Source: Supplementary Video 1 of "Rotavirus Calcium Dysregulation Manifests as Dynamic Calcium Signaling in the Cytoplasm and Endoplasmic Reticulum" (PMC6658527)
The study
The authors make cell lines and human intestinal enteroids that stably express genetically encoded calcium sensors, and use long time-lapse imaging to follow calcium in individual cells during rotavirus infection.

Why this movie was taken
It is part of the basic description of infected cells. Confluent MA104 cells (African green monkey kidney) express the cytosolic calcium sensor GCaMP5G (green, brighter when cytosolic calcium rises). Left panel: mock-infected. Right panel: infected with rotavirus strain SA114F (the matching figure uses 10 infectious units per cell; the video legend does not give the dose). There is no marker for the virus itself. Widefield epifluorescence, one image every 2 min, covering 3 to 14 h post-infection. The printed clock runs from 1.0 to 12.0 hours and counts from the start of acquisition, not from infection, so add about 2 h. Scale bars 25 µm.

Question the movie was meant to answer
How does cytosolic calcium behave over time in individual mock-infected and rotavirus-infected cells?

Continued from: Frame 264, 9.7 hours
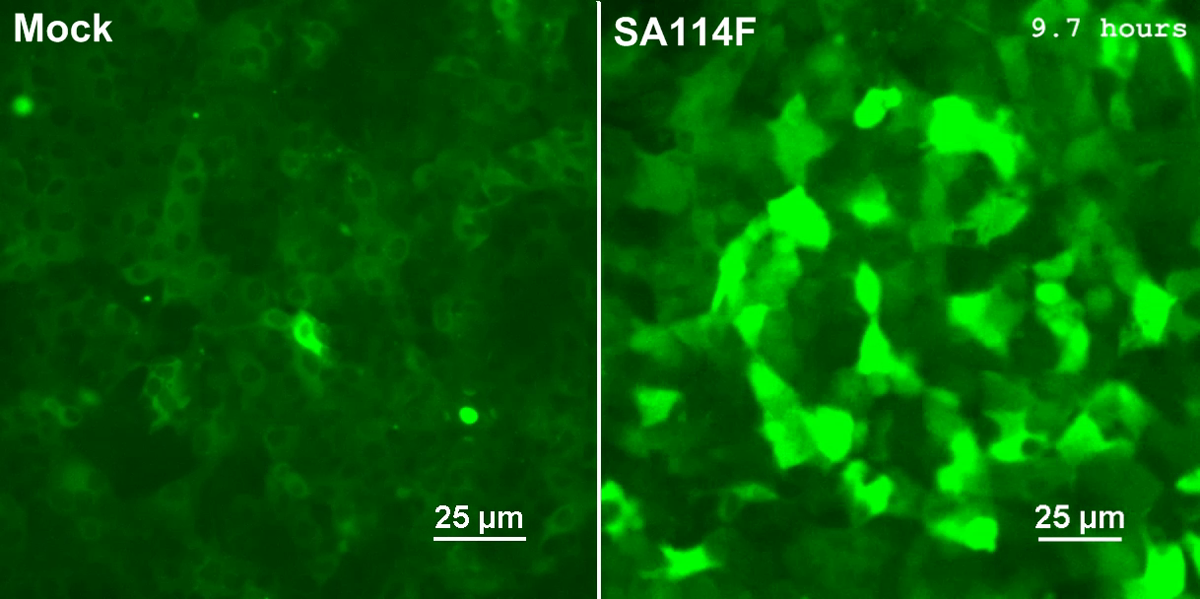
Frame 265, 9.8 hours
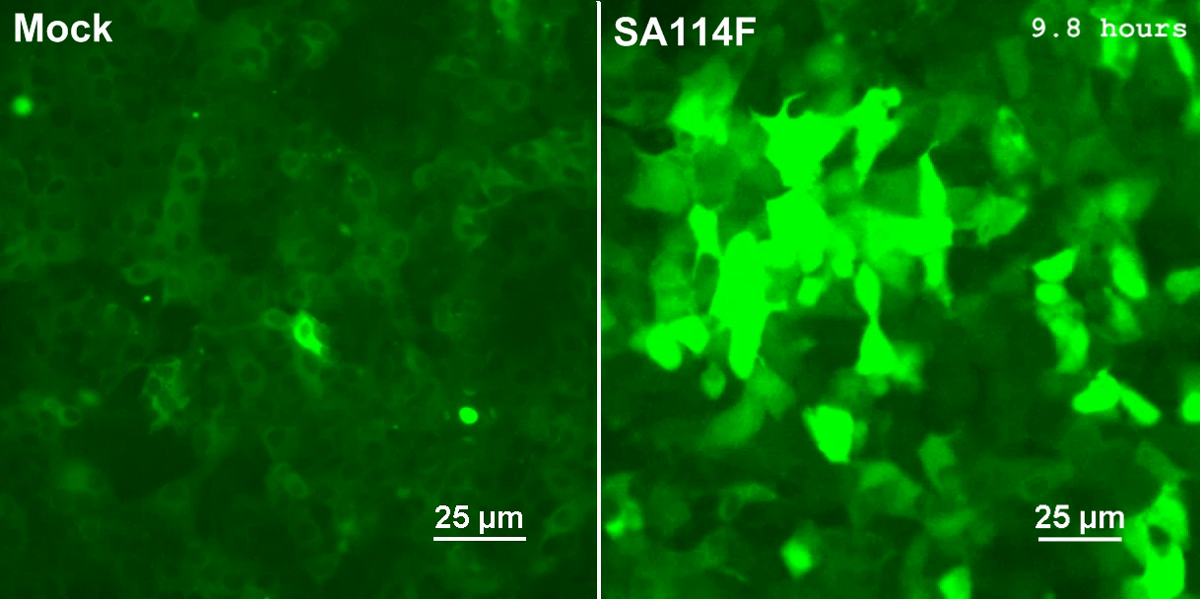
At about 11.7 to 11.8 h post-infection, the infected monolayer fires a large contiguous group flare while cells elsewhere clear their calcium. Around the leaf-shaped cell and its persistently high neighbour, cells that were dim or only modestly raised at clock 9.7 h are intensely bright by 9.8 h, together with a large cell above and elongated cells to one side. Cells at the margin rise more weakly, as expected if ADP from one source thins out with distance, although out-of-focus light from saturated neighbours adds to that gradient, and gap-junction coupling or coincident NSP4-driven pulses remain possible.

Meanwhile a bright cluster near the top and several cells lower down fade within minutes, so their pumps still clear the load. This alternation probably reflects which cells have refilled their ER and regained receptor sensitivity.

The small oval cell at the centre stays high through both events, again fitting sustained elevation. The triangular cell touching it is also high in both frames, but it dipped only minutes earlier, so it is still pulsing. Mock cells do not change.

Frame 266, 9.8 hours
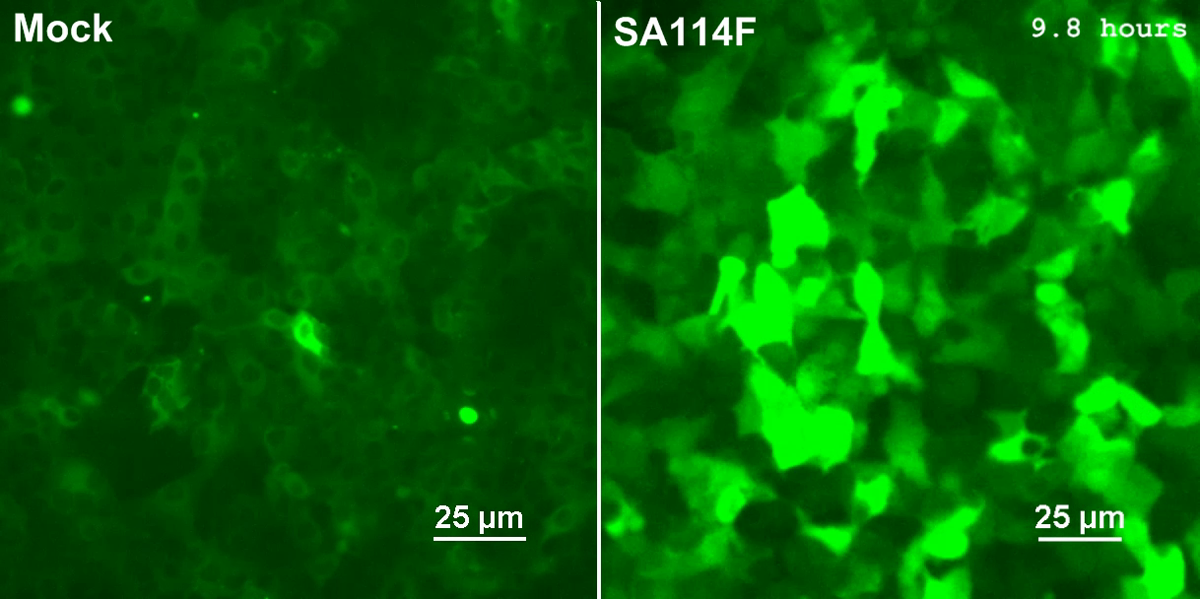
Calcium clears from most of the flaring group within minutes while other infected cells take up the signal, still at about 11.8 h post-infection. The large cell above, the elongated cells to one side and the bright pair on the other all drop to dim or modest levels. Pumps can therefore still empty a cytosol that had saturated the sensor.

A cell adjoining the persistently high wedge-shaped cell now flares with it, and so do cells near the top, far edge and lower edge. This could be ADP reaching neighbours just beyond the spent group, whose ER stores and receptors are probably still recovering. However, dim cells separate several of these sites, so independent NSP4-driven pulses fit them as well.

The leaf-shaped cell and the cell above it stay high, through slower clearance or refiring. The small oval cell remains high through another neighbouring recovery, as expected if its elevation is its own. The triangular cell is still high too, which may be one long pulse or several. Mock cells do not change.

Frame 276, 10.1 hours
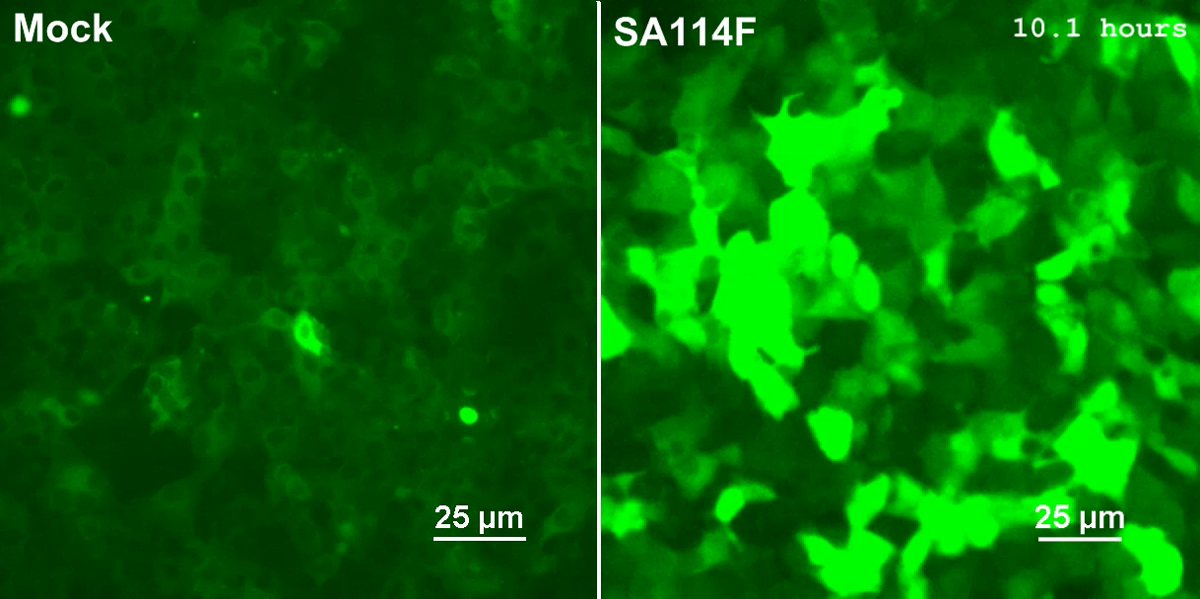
Infected cells now reload and refire within minutes, at about 11.8 to 12.1 h post-infection, while a few hold calcium high. The leaf-shaped cell dims by clock 9.9 h, is high again two minutes later, dims by 10.0 h and flares by 10.1 h with a large contiguous group. A star-shaped cell above fires three times from 10.0 to 10.1 h, once every 4 minutes, falling to a modest level between. Store-operated entry probably refills the ER fast enough to allow this, though each pulse could also be largely entry from outside. An exact every-other-frame rhythm may also hide faster cycling.

The last group flare, the largest of this interval, takes in cells that fired in the flares before it, which fits ADP reaching neighbours again once they have recovered. A separate chain lights along the lower edge, so several sources are likely active.

The triangular cell clears by 9.9 h and stays dim until the last frames. The small oval and wedge-shaped cells do stay high, and an elongated cell between the leaf-shaped cell and the wedge joins them from 10.0 h. The tilted oval cell, still raised, begins a slow fade, so sustained elevation need not be permanent. Mock cells do not change.

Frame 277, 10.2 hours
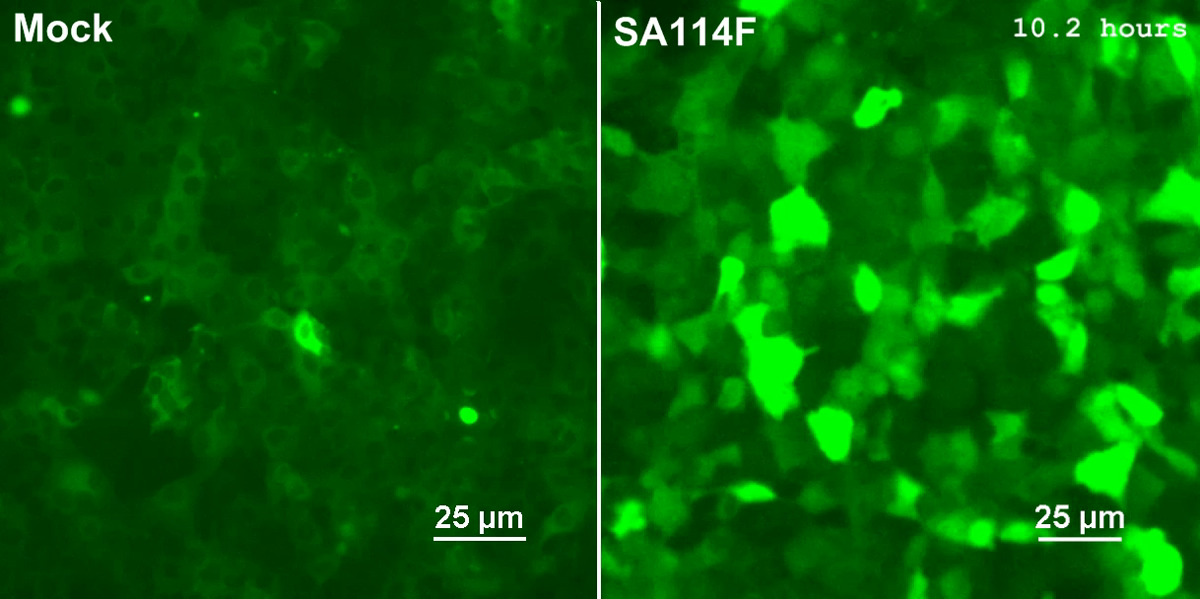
Infected cells that flared together now recover at different rates, at about 12.1 to 12.2 h post-infection. Within minutes, most of the contiguous group around the leaf-shaped cell clears, and the star-shaped cell falls to a modest level. The cell just beneath it and a lobed cell at its upper side stay high, as does part of the leaf-shaped cell's group, although one rounded neighbour against that group is already dim. Such sharp differences between touching cells suggest that each sets its own recovery through pump capacity, NSP4 leak and store-operated entry. They do not rule out gap junctions having helped start the flare.

The chain along the lower edge also largely subsides, while cells near the far edge light, so activity moves to other sites rather than stopping.

The small oval and wedge-shaped cells remain high, and the elongated cell still seems to belong with them. The oval's adjacent partner dims, so its neighbour's calcium is not what keeps it raised. Mock cells do not change.

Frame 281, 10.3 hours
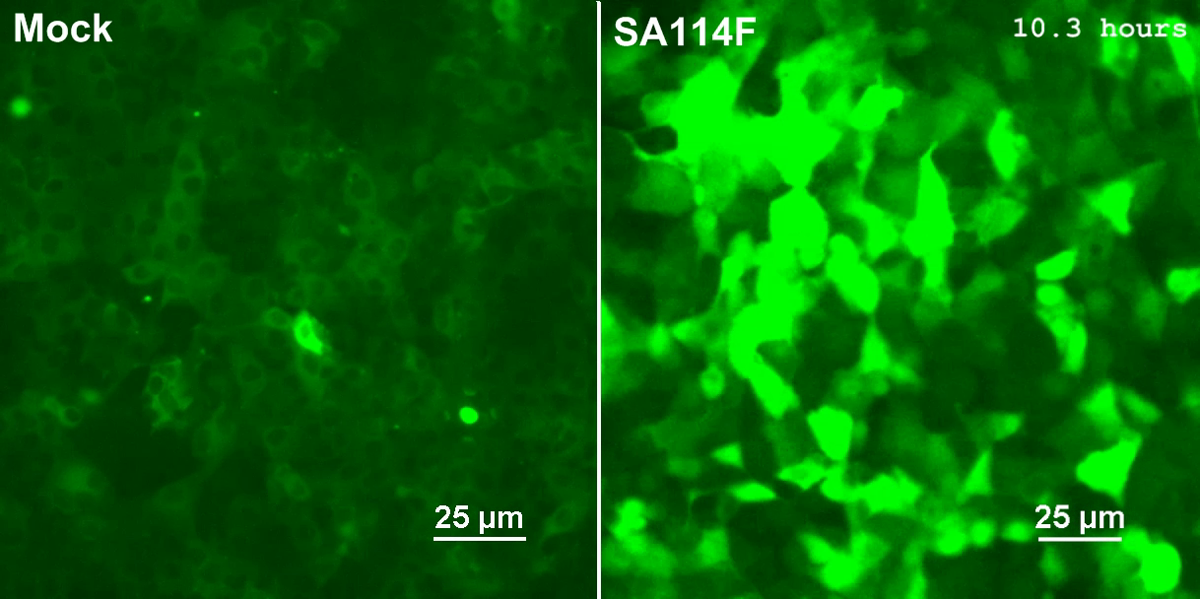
Infected cells now fire, clear and refire within about 4 to 6 minutes, at about 12.2 to 12.3 h post-infection, and end in another large group flare. The star-shaped cell flares, falls to modest levels for two frames, then fires again with a broad cluster beside it. A spindle-shaped cell to one side of the small oval cell is high, dim and high again in consecutive frames; while it is dim, a touching neighbour is high. Such alternation fits brief refractoriness after release, with each cell answering neighbours' ADP once its ER and receptors recover, though independent NSP4-driven pulses could also interleave.

The bulk of the leaf-shaped cell's group clears within 2 minutes, leaving the elongated cell distinctly high, which strengthens its place among the sustained cells. The oval, the wedge-shaped cell, the cell beneath the star and the lobed cell also stay high, probably because leak and entry outpace their pumps, though saturation could hide pulses. Mock cells do not change.

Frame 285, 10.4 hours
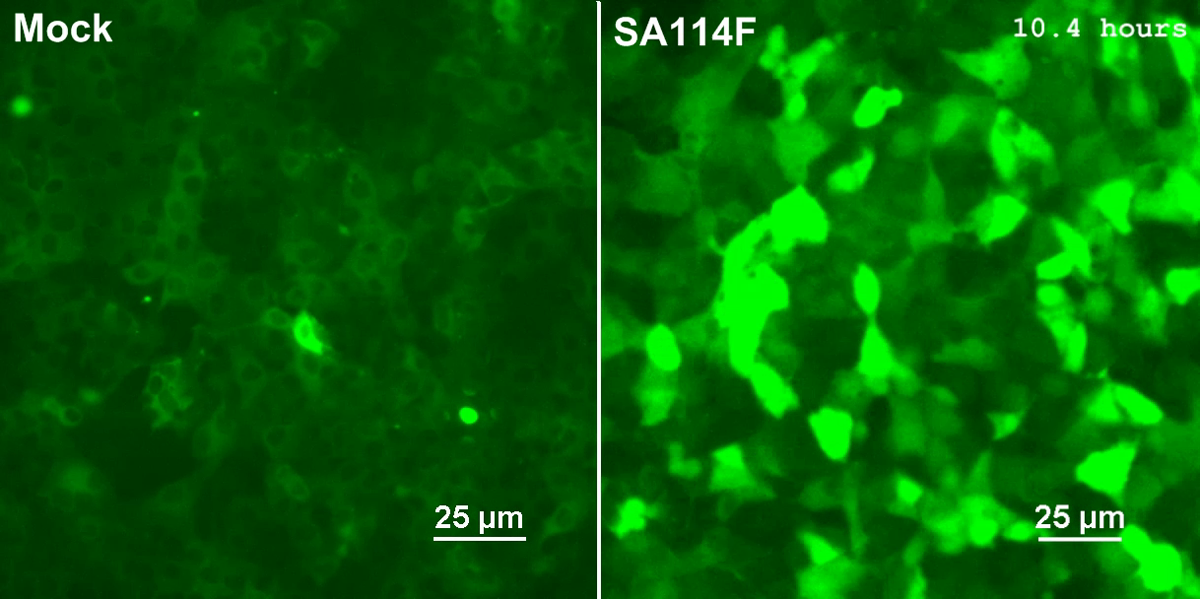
Touching groups of infected cells now fire at different moments, at about 12.3 to 12.4 h post-infection. The broad cluster beside the star-shaped cell flares at the start, clears within 2 minutes, stays mostly low for two frames, then saturates the sensor again after about 6 minutes and clears once more. The star-shaped cell stays high one frame longer but rejoins that second flare. The leaf-shaped cell's group is mostly low during it and lights in the next frame, as the cluster empties.

This order could reflect ADP passing to neighbours that have just recovered, but known intercellular calcium waves cross adjoining cells in seconds, so a lag near 2 minutes may equally mean slower ER refilling, a separate NSP4-driven pulse, or pulses missed between frames.

One neighbour of the oval cell flares with the upper cluster the first time and a different one the second, and each clears, so the same source need not recruit the same cells twice. The oval, wedge-shaped, lobed and beneath-star cells stay high throughout. Sustained elevation therefore still belongs to particular cells. Mock cells do not change.

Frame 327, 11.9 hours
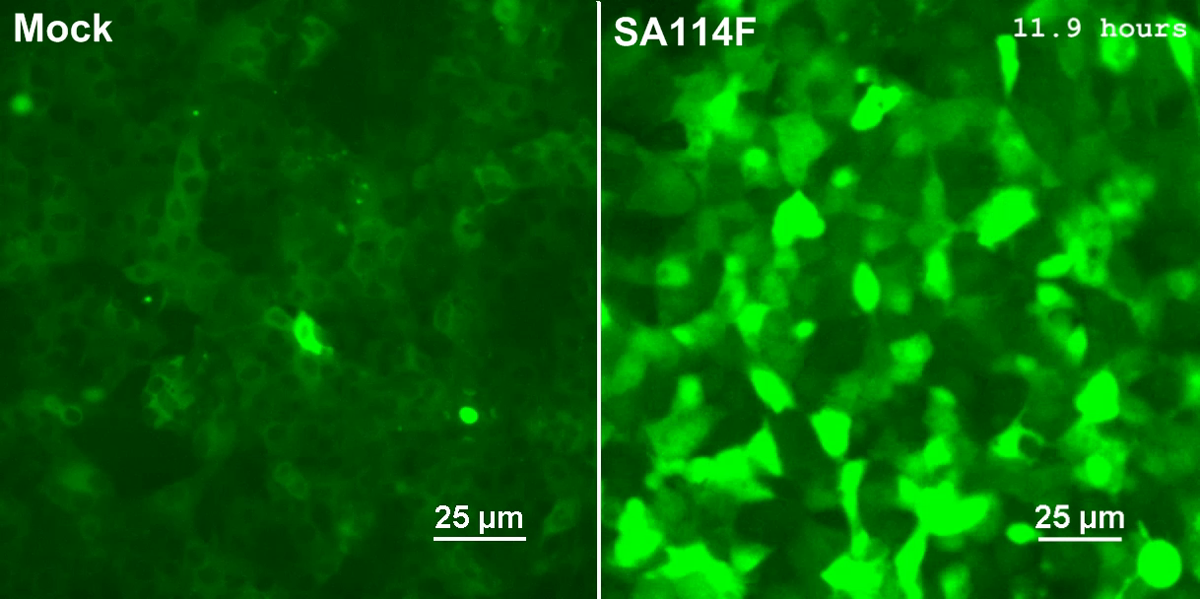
Infected cells keep firing and recovering at about 12.4 to 13.9 h post-infection, so late infection has not locked the monolayer into high calcium. The star-shaped cell pauses from about clock 10.4 to 10.9 h, then saturates the sensor at 10.9, 11.0, 11.1, 11.2 and 11.3 h, returning each time to a modest level. The leaf-shaped cell's group is high at 11.2 h and has largely cleared by 11.4 h. Across the field, pulses are no more frequent than an hour earlier, but the level between them is slightly higher, through raised baseline calcium or stray light from bright neighbours. By 11.9 h activity is strongest along the lower edge.

The small oval, wedge-shaped, elongated, lobed and beneath-star cells stay high, and a narrow cell near the upper edge joins them from 10.7 h. NSP4 leak and entry probably outpace their pumps, though saturation could hide pulses. The tilted oval cell instead keeps fading. A bright cell in the lower corner is smoothly round by 11.9 h, possibly early cytopathic detachment.

Mock cells still signal occasionally: small groups rise for one frame at 10.6 and 11.2 h, and a single cell at 11.0 h, none of them sustained.

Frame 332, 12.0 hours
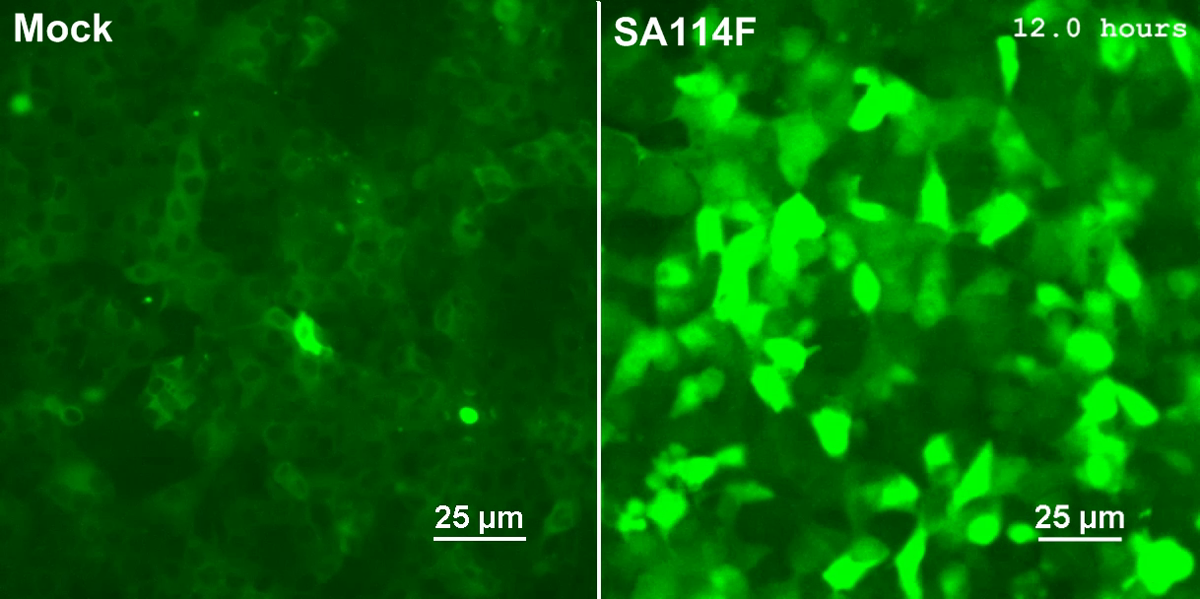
Infected cells still discharge and clear calcium within minutes at about 13.9 to 14 h post-infection, so pumps and refillable stores still work in much of the monolayer. The star-shaped cell saturates the sensor twice, 4 minutes apart, dropping to modest levels between. The spindle-shaped cell and a cluster beside the beneath-star cell rise with it both times, then again by clock 12.0 h without it. Shared ADP could pace them, but at 2 min sampling this apparent 4 min rhythm may hide faster cycling.

The small oval, wedge-shaped, elongated, lobed, beneath-star and narrow cells stay high throughout, probably because NSP4 leak and entry outpace their pumps. The rounded corner cell now has a lobed outline, from blebbing or a flaring neighbour's overlap, so early detachment remains unproven.

Mock cells do not change. Infection here therefore mainly brings discrete, repeated calcium pulses, with sustained elevation in a minority. The level between pulses has also crept up in pulsing cells such as the star-shaped one, so pulses ride on a modestly rising baseline, part of which may be stray light.

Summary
Resting MA104 cells keep cytosolic calcium low by pumping it out or into the ER. From other work, rotavirus NSP4 leaks ER calcium and provokes store-operated entry (PMC10790754). Most cells in both monolayers were at rest from clock 1.0 to 2.4 h (about 3 to 4.4 h post-infection), but a few infected cells, notably the central oval cell, already gave one-frame pulses. Infected pulses multiplied: about 28 local flares from 2.4 to 3.9 h and 65 by 5.3 h, against 3 and 1 in mock. Some cells repeated by 3.1 h. Touching cells flared in groups from 5.1 h and clearly from 6.0 h; by 7.2 h one patch spanned nearly a third of the field. Pulse frequency levelled off after about 9 h. The small round cell stayed saturated from 6.2 h and the central oval cell from about 7.7 h; others, including the large wedge-shaped cell, joined from 8.6 h, probably because leak and entry outpaced pumping. One, the tilted oval cell, later faded slowly. Pulses and sustained elevation both continued to 12.0 h (about 14 h post-infection). Mock cells gave occasional one-frame pulses throughout, some in small groups, with no lasting change.

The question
Mock cells hold a steady, low baseline with sparse, brief transients. Infected cells fire discrete, repeated pulses that become frequent and recruit neighbours, while a minority become persistently high and the level between pulses rises modestly. The movie answers this clearly in qualitative terms. The wedge-shaped cell below the broad cell shows repetition (high at 6.9 h, low at 7.4 h, high at 7.8 h, low at 8.1 h), and frames at 1.0, 6.7, 9.7, 10.2 and 12.0 h show the divergence from mock. It answers only partly for pulse rate, amplitude and baseline. In a companion recording taken every 1.5 s, pulses lasted about 10 s, so 2 min sampling misses most of them; bright cells also saturate, and out-of-focus light may lift dim neighbours. One field per condition and no viral marker leave each cell's infection status unknown.

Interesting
1. Contiguous infected cells flare together (6.0 h onward, largest at 7.2 to 10.4 h). In other rotavirus work, blocking or deleting the ADP receptor P2Y1 prevents such waves (PMC7891116), so ADP is the likelier link than gap junctions. Grouping is clear; spread is only suggested here, although in the faster companion recording group flares generally reach more distant cells later, over tens of seconds. Test with fast imaging, P2Y1 blockers, apyrase, gap-junction inhibitors and sparse infection with a marked virus.

2. A minority stay high while touching cells recover, notably the central oval cell, which pulsed from the first minutes and stayed saturated from about 7.7 to 12.0 h. They may make more NSP4 or have weaker pumps. I am fairly sure they stay bright, less sure calcium is constant, given saturation, rounding and possible refiring. Test with a lower-affinity ratiometric sensor, faster imaging and NSP4 staining of the same cells.

3. Infected cells refire within about 4 minutes, even late (10.1 and 12.0 h), and probably faster. This implies rapid ER refilling or repeated entry from outside. In a companion movie, infected cells given the store-operated entry blockers 2-APB or BTP2 flare much less than vehicle controls, which favours a need for entry, though 2-APB has other targets. Whether entry supplies each pulse directly or refills the ER is open. Test with simultaneous ER and cytosolic sensors, Orai deletion and removal of external calcium.

